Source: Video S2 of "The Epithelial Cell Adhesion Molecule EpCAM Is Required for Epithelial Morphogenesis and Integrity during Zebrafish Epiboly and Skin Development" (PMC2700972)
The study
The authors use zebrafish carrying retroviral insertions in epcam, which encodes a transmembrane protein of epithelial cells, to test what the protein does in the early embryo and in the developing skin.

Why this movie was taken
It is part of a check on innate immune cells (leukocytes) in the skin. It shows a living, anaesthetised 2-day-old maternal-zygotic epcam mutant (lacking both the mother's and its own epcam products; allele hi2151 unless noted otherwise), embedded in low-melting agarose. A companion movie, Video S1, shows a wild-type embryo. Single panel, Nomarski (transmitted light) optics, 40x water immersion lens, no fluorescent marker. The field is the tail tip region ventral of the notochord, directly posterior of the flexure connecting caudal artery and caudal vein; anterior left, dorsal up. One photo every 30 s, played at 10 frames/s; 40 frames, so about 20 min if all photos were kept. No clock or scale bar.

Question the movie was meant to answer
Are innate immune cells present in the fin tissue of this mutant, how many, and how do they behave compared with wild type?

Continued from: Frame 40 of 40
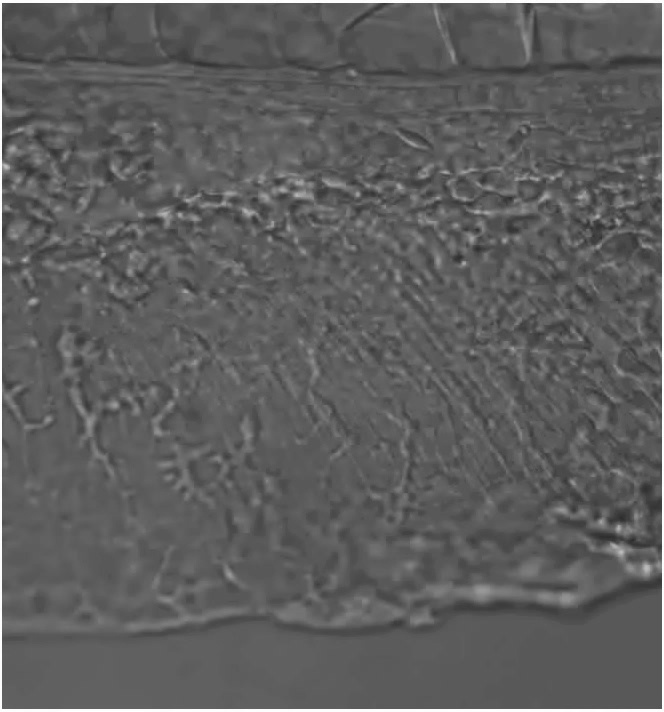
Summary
The fin fold is two epidermal sheets around a fibrous matrix. In this mutant it holds two kinds of cell: slender, forked and hooked cells that keep their place for the whole 20 min, probably mesenchyme, and knobbly or granular cells that crawl over and between them. Blood flow continues throughout, replacing erythrocyte profiles between photos.

The clearest crawling cell lies between two stationary branched cells of the anterior fin at 4 min, arches from one to the other by 8 min, forms a star on the second by 11.5 min, and gathers beyond it by 16 min. A second rounds up ventral of the vessel at 10 min, spreads down to the forked cell, and by 17 min has poured across to the slender one. In mid-fold, a granular cell travels anteriorly and then ventrally past the hooked cell, and another slides down a strand to the next branched cell between 12 and 17 min. A spindle cell pushes out a dorsal bulge at 4 min, advances again at 8 min and is lost from view by about 11.5 min. Streaks leaving the side of the granular cell near the vessel creep ventrally from about 8 to 15 min. That granular cell itself stays anchored. Small focal shifts occur, but do not explain movements along different courses.

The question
Yes, innate immune cells are very probably present. Four cells can be followed across resident neighbours, and two more (the spindle cell and the streaks by the granular cell) are likely, giving about four to six active cells in this field. That is a minimum, because cells enter and leave focus. They round up, spread, branch and crawl in various directions, mostly two to four erythrocyte lengths during the movie, without obvious gathering at the ragged margin. If an erythrocyte is about 10 µm long (assumed), this is a few micrometres per minute, similar to macrophages elsewhere in two-day zebrafish (about 2.2–2.4 µm/min, PMC8115330).

The companion wild-type movie looks different. Its branched fin cells keep their bodies and arms for about 19 min, the rounded refractile cells below the vessel stay put, and no cell is seen crossing the fin, although blood moves. At any moment about 7% of the anterior fin area in the mutant differs strongly from its usual appearance, against none in the wild type. This supports more, or more active, immune cells without EpCAM. It is one embryo of each kind, with no marker and slightly different fields, so it cannot prove the cause or separate macrophages from neutrophils.

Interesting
1. Crawling cells seem to use stationary mesenchyme as stepping stones, transferring from one to the next (frames 12–24, 30–36). I am fairly confident of the transfers, less of the cell type. Differently labelled macrophages, neutrophils and mesenchyme in confocal stacks would test this.

2. Loss of EpCAM may draw immune cells into the skin through epithelial stress or leakiness. In another zebrafish epithelial mutant, hai1a, highly motile neutrophils invade the epidermis and wander randomly (PMC8291973). Nothing here reports the signal. Confidence in the mechanism is low; leukocyte counts in many mutants, with hydrogen peroxide imaging and restored skin EpCAM, would test it.

3. The granular cell loses its coarse, refractile contents without leaving (frames 1–30). It could be a phagocyte digesting debris, a granulocyte releasing granules, or a dying cell; focus may contribute. Confidence is low to moderate. A leukocyte reporter with lysosomal and cell-death dyes would distinguish these.

4. The margin looks thickened posteriorly, and a swelling becomes sharply notched at its anterior end by frame 9 and stays so. Epidermal cells may be bunching or poorly attached, but focus or normal tail shape could explain it, and the wild-type field does not show the margin. Confidence is low. Membrane-labelled mutant and wild-type epidermis, filmed over hours, would test this.

